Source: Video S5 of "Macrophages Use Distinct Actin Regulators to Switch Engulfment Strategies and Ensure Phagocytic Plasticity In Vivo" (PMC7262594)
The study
The authors use Drosophila genetics and live imaging in embryos to study how macrophages take up dead cells and other material, and what actin regulators do in this.

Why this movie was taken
It looks at control (wild-type) macrophages during normal development, with no wound or mutation. The embryos are at stage 12, when macrophages are dispersing along the ventral side and meeting apoptotic corpses. Macrophages express LifeAct-GFP (F-actin, green). The whole embryo expresses mCherry-moesin (F-actin probe, red); debris appears as dense, bright red fluorescence. There are two examples, one per row: the left panels show green only, the right panels green and red merged. White arrows mark debris. Frames are maximum-intensity projections of spinning disc confocal stacks (20 slices, 0.5 µm apart), taken every 30 s; the printed clock runs from 00:00 to 15:00 (min:s). Scale bar 10 µm.

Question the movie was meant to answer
How do wild-type macrophages behave towards nearby debris, what shapes do their protrusions take, and do the two examples differ?

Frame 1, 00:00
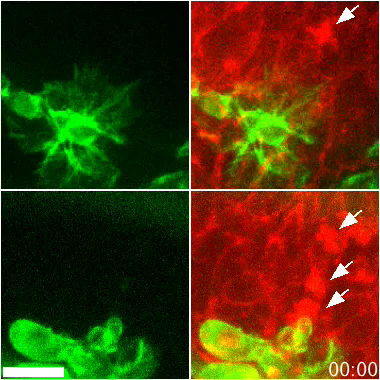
Drosophila embryonic macrophages (hemocytes) both patrol the embryo and clear its dead cells. At stage 12 they spread along the ventral side, crawling with actin-rich lamellipodia and filopodia. From other work, receptors such as Draper recognise dying cells, and actin remodelling then drives the membrane around the corpse to form a phagosome. Here LifeAct-GFP reports F-actin in macrophages only, while mCherry-moesin labels all cells and shows debris as dense clumps. The test is how unperturbed macrophages deploy protrusions towards those clumps.

The first macrophage is widely spread, about 15 µm across: a thin, fan-like lamella ribbed by radial actin bundles surrounds an actin-dense body. It extends in several directions, so it is not yet committed to the marked debris, which lies several micrometres beyond its edge. A neighbouring macrophage touches or nearly touches it.

The second example begins closer to its target. A macrophage whose body lies mostly out of view carries two actin-rimmed rings, roughly 3–4 µm wide, beside the nearest of three debris clumps, with a small lamella to one side. The rings are probably phagocytic cups or young phagosomes, although looping protrusions could look similar in projection. The smooth, elongated lobe joined to it may be a process of the same cell or a neighbour. mCherry signal within both may be earlier meals, but the macrophages' own moesin probe could contribute. The two farther clumps remain uncontacted.

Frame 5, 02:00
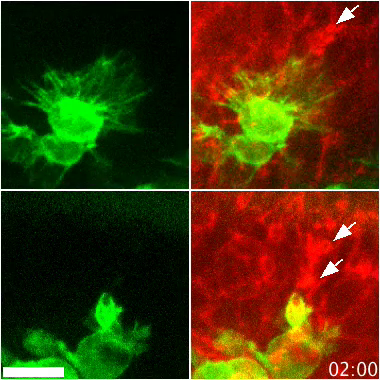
The first macrophage is polarising towards the debris. Its lamella behind the cell body is lost over about 90 s, while the fan on the debris side persists and advances. By 02:00 an actin-rich point at its edge lies within a micrometre or two of the debris, which has itself stretched towards the cell. Arp2/3-driven branched actin probably pushes the sheet, with bundles stiffening it. A rounded, actin-rimmed body with a faint lamella of its own now lies behind the cell, probably a neighbouring macrophage that has come into contact.

The second macrophage instead builds one narrow arm, and its rounded body comes into view beneath it while the smooth lobe alongside dims. Its two rings remodel within a minute into a pronged protrusion that reaches about 4 µm further, so they were probably changing cups or loops rather than sealed phagosomes. From 01:30 the nearest clump is no longer separate, and mCherry overlaps the actin-dense tip, suggesting engulfment, although the cell's own probe contributes. By 02:00 the tip opens like a crown towards the next clump, as a new phagocytic cup would.

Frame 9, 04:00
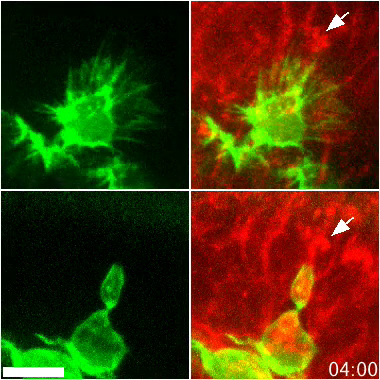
The second macrophage swallows its next clump at the end of the arm, several micrometres from the cell body. The arm tapers to reach the debris at 02:30, forks at 03:00, and by 03:30 encloses it. By 04:00 an actin-rimmed, mCherry-filled compartment about 7 by 4 µm hangs from a thin neck, and the clump is no longer separate. The two prongs were probably cup lips that met around it, though projection cannot prove sealing. Meanwhile the earlier mCherry-rich content moves from the arm's base into the cell body, so inward transport overlaps with a new capture.

The first macrophage's fan touches its debris at 02:30, then draws back, leaving the main clump outside. An actin loop formed near the contact appears to move inward, and mCherry rings lie in the body by 04:00, so it may have taken a fragment.

The neighbouring macrophage behind it loses its rounded outline and flattens into spiky protrusions.

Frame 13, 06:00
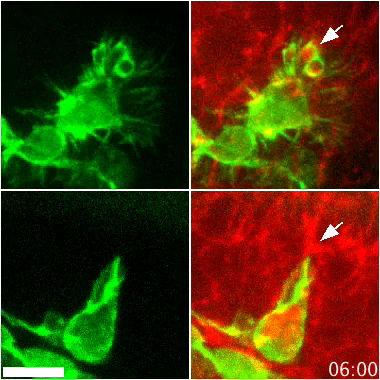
The first macrophage now captures its debris at the edge of its fan, after the failed touch at 02:30. An actin bundle reaches the clump at 05:00, prongs flank it at 05:30, and by 06:00 an actin-rimmed cup surrounds much of it, next to a closed-looking ring about 3 µm wide with mCherry inside. Local actin assembly probably turned part of the fan into phagocytic cups. Earlier, a dense actin patch flared at 04:30 where the mCherry rings lay in the cell body, opened into a horseshoe, and dispersed by 05:30. It may be a transient actin coat on a young phagosome, as described in other phagocytes, or local contraction.

The second macrophage draws its cargo home: the thin neck widens by 05:00, and the mCherry-filled compartment joins the cell body by 05:30. Its arm does not retract with the cargo. The tip re-forms as a tapered, actin-bundled sheet touching the last marked clump, not yet enclosing it. Both cells thus capture debris away from the body, one from a broad fan, the other from a single arm.

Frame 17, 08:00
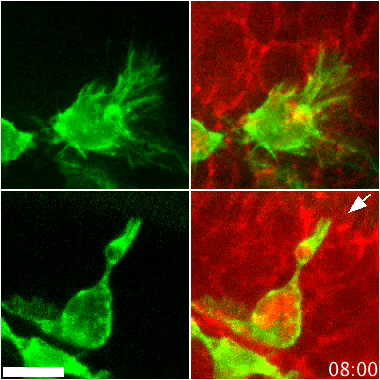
The first macrophage is internalising its catch. By 06:30 two actin-dense cups stand on its debris side, both with mCherry, so a second fragment may have been taken. One flattens onto the body by 07:00 and its dense actin disperses by 07:30. The other, around the marked debris, collapses inward and by 08:00 is one compact, actin-dense, mCherry-positive spot inside the cell. This catch travels about 7 µm, whereas the body shifts only about 2 µm the same way, back from the capture site and partly along with the tissue. Inward pulling, perhaps by actin flow or myosin, therefore probably does most of the work. Spikes grow outward from the cups as they retreat, and by 08:00 bundles rebuild the fan, so uptake does not stop exploration. The neighbour that had pressed against its rear detaches by 07:30; contact repulsion, known in these cells (PMC4398973), could explain this.

The second macrophage repeats its arm cycle. The tip touches the clump at 06:30, forks at 07:00, and by 08:00 an mCherry-filled, actin-rimmed compartment about 3 µm wide sits behind a thin neck. Some debris remains beside it, so uptake may be partial. Two prongs already extend beyond towards a newly marked target, so the previous clump was not the last.

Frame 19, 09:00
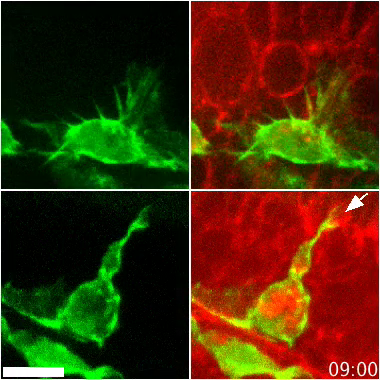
The first macrophage loses the actin around its catch and turns away from the cleared site. The dense actin spot shrinks by 08:30 and is gone by 09:00, while small mCherry puncta remain in the body; this would fit a phagosome shedding its actin coat, as in other phagocytes. The body elongates and shifts 3–4 µm away from the fan, which thins and shortens. Spikes lie where the cell edge was, so some are probably retraction fibres rather than new filopodia. Thick actin bundles build on the side away from the neighbour, suggesting a new leading edge.

The second macrophage again overlaps transport with capture. Its neck shortens and thickens as the mCherry-rich cargo moves about 2–3 µm to the arm's base, without yet merging with the body. Meanwhile the two prongs narrow to a fine tip at 08:30, which advances and flares against the marked debris by 09:00, probably the start of another cup.

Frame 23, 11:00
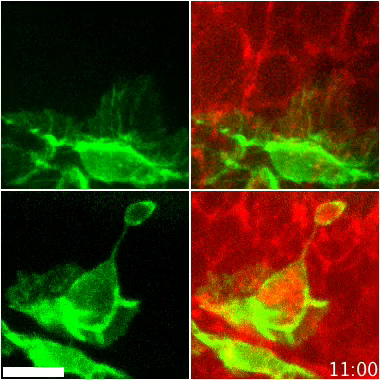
The second macrophage completes another capture at its arm tip. The cup opens widest at 09:30, its lips converge around the marked debris by 10:00, and by 10:30 continuous actin rims an mCherry-filled compartment about 6 by 3 µm. Actin is strongest at the far end, where the lips would meet, although projection cannot prove sealing. Behind it the arm thins to a thread about 5 µm long as the previous cargo merges with the cell body. No new prongs extend past this catch. A thin sheet that was already present on one side widens and another spreads on the opposite flank while the arm is still extended, so this cell makes sheets and an arm at the same time.

The first macrophage's body shifts about another 3 µm from its capture site, but its fan broadens again with fine ribs, so the earlier turn was not a full withdrawal. It also spreads a thin sheet on the flank where the neighbour had been, and actin bundles there buckle at 10:30 while dense actin lines the fan's base. In other work, actin fibres between colliding hemocytes deform when their lamellae part (PMC4398973), so released tension could cause this, although compression by another cell is also possible.

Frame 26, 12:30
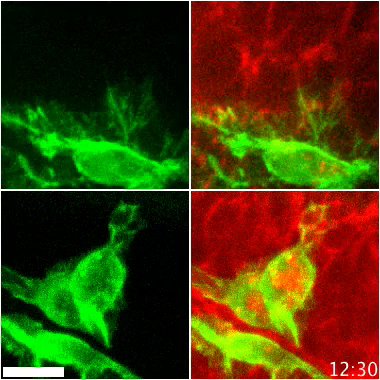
The second macrophage reels in its latest catch, but the actin around it does not stay a neat capsule. The neck shortens from about 5 to 2–3 µm and thickens, partly because the body advances, some of that along with the surrounding tissue. The smooth rim fades, a second loop forms beside the neck at 12:00, and by 12:30 the tip is a ragged pair of loops with small spikes and weaker mCherry. Either the capture completed by 11:00 was an unsealed cup that is now reopening, or the phagosome is losing actin while new protrusions form; projection cannot separate these.

Its sheets are short-lived: the side lamella is lost by 11:30, and the broad one narrows into a bundled extension. The mCherry in the body breaks into lumps, probably separate phagosomes. Beside it a second rounded lobe fills in with its own mCherry-filled hollow, enlarging the dense mass by about a fifth since 11:00. It could be the same cell thickening around another phagosome, or a second macrophage overlapping it.

The first macrophage's fan ribs gather into converging bundles as the sheet between them thins. Its buckled flank straightens into a cable by 11:30, suggesting restored tension; by 12:30 clumped actin lies there, which may belong partly to an overlapping neighbour.

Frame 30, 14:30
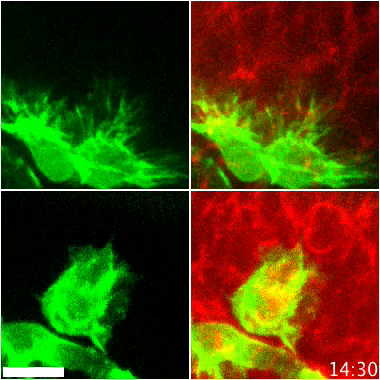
The second macrophage ends its arm-based reach by pulling the last catch home. By 13:00 the ragged loops tighten into one actin-rimmed ring, 3–4 µm wide with mCherry inside, on a very short neck. It docks against the body at 13:30, lies within the cell margin at 14:00 and is no longer distinct by 14:30. This makes lasting cup reopening less likely, though the moment of sealing stays unseen. No new arm forms; the cell compacts and puts out spikes and thin sheets, while the opposite extension shrinks to threads, probably retraction fibres, then disappears. The boundary between the two rounded lobes persists to 14:00 and then fades, so part of this mass may still be a second, overlapping macrophage.

Beside the first macrophage, a neighbour's rounded body comes into view at 13:00, bearing mCherry-positive actin loops that could be cups. Their narrow contact becomes broad and actin-dense by 14:30, while the first cell builds bundled spikes on its far side and its old fan becomes spiky. This would fit early contact repulsion, in which colliding hemocytes couple their actin before parting (PMC4398973), but the cells have not separated.

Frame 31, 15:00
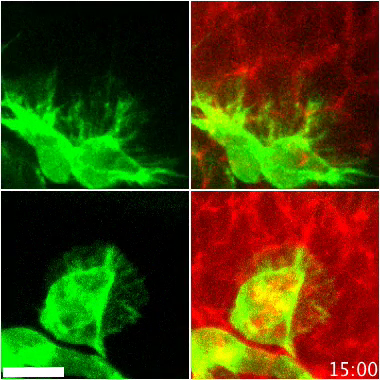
The second macrophage turns from retrieving cargo to spreading again. Within 30 s its separate thin sheets become an almost continuous, finely ribbed lamella around the two sides facing away from its neighbour, reaching about 4–6 µm beyond the body and roughly doubling the thin-sheet area. Such fast, broad growth suggests Arp2/3-driven branched actin, perhaps helped by actin or membrane freed as the last cup was absorbed. Actin along the body's edge sharpens into a straight cable ending in a foot close to the neighbour, probably under tension. Lumpy mCherry remains inside, consistent with retained meals.

The first macrophage stays joined to its neighbour along dense actin, so repulsion remains unproven. Its far-side bundles converge into a tapered extension, while its fan is reduced to fewer, thicker ribs.

Across the movie, one cell caught debris at the edge of a broad fan and the other by repeated single-arm cups. The second cell had already carried wide sheets at 10:30–11:00 with its arm out, so these protrusions can coexist and need not mark fixed cell types. If two macrophages overlap here, the final lamella may not belong only to the cell that made the arm.

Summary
Drosophila macrophages clear dead cells by remodelling the actin network that also drives crawling: protrusions reach debris, form cups around it and draw it in.

The first macrophage polarised a broad fan towards its debris by 02:00. It touched at 02:30, drew back, then formed actin-rimmed cups at 05:00–06:00. The cup around the marked debris collapsed into the body as an actin-dense spot by 08:00, which vanished by 09:00; a second, smaller cup flattened onto the body by 07:00. The cell then shifted away and by 14:30 shared a broad, actin-dense contact with a neighbour.

The second macrophage used a narrow arm. It probably took the nearest clump by about 01:30, then captured others at the arm tip by 04:00, 08:00 (perhaps partially) and 10:30. Each mCherry-filled compartment moved towards the body, usually while the tip reached for the next target. Wide thin sheets spread around the body at 10:30–11:00 with the arm still out. The last catch merged by 14:30, and by 15:00 a broad lamella had spread.

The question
The movie answers this partly. Both macrophages extend towards nearby debris and appear to engulf it away from the body. Their protrusions differ: a ribbed fan with cups at its edge (04:00–06:00), versus a tapered arm that forks, encloses debris and holds it behind a thin neck (02:30–04:00, 09:00–10:30). The first cell makes one clear capture and perhaps a second, the second cell probably four in sequence. The sheets at 10:30–11:00 show that the arm-forming cell can also make lamellae. Nothing here reports how much free space each cell has; the companion dextran movie from the same study is described as linking arm-like uptake to narrow spaces and sheet-like uptake to open ones, so confinement could explain the difference. Two cells cannot show how common each mode is, projection cannot prove sealing, and no test separates attraction to debris from chance encounter.

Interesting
1. The arm works as a relay. At 09:00 one cargo moves inward while the tip flares at another clump. Keeping the arm may save rebuilding it, and aligned debris or a narrow tissue channel may set its path. The overlap is clear; the benefit is a guess. Test: compare capture rates for clustered and scattered corpses in open and narrow spaces, using a membrane marker.

2. Actin flares and disperses near ingested material (04:30–05:30) and around the first cell's catch (08:00–09:00). This could be phagosome coating and uncoating, or local contraction. Transient actin coats occur on some phagosomes in other macrophages, though rarely around inert beads (PMC2920849). Confidence is low to moderate. Test: image LifeAct with PI(3)P, Rab5 and myosin II reporters in single planes.

3. Arm and sheets do not simply exclude each other. The second cell's thin sheets covered nearly as much area at 11:00, with the arm extended, as at 15:00, about a minute after its last cup was absorbed; between these times they fell to about half. The final spread may use freed actin or membrane, or follow contact with a neighbour, and an overlapping second macrophage could contribute to it. Test: label macrophages individually and measure lamella area around many uptakes, and in embryos lacking apoptosis.

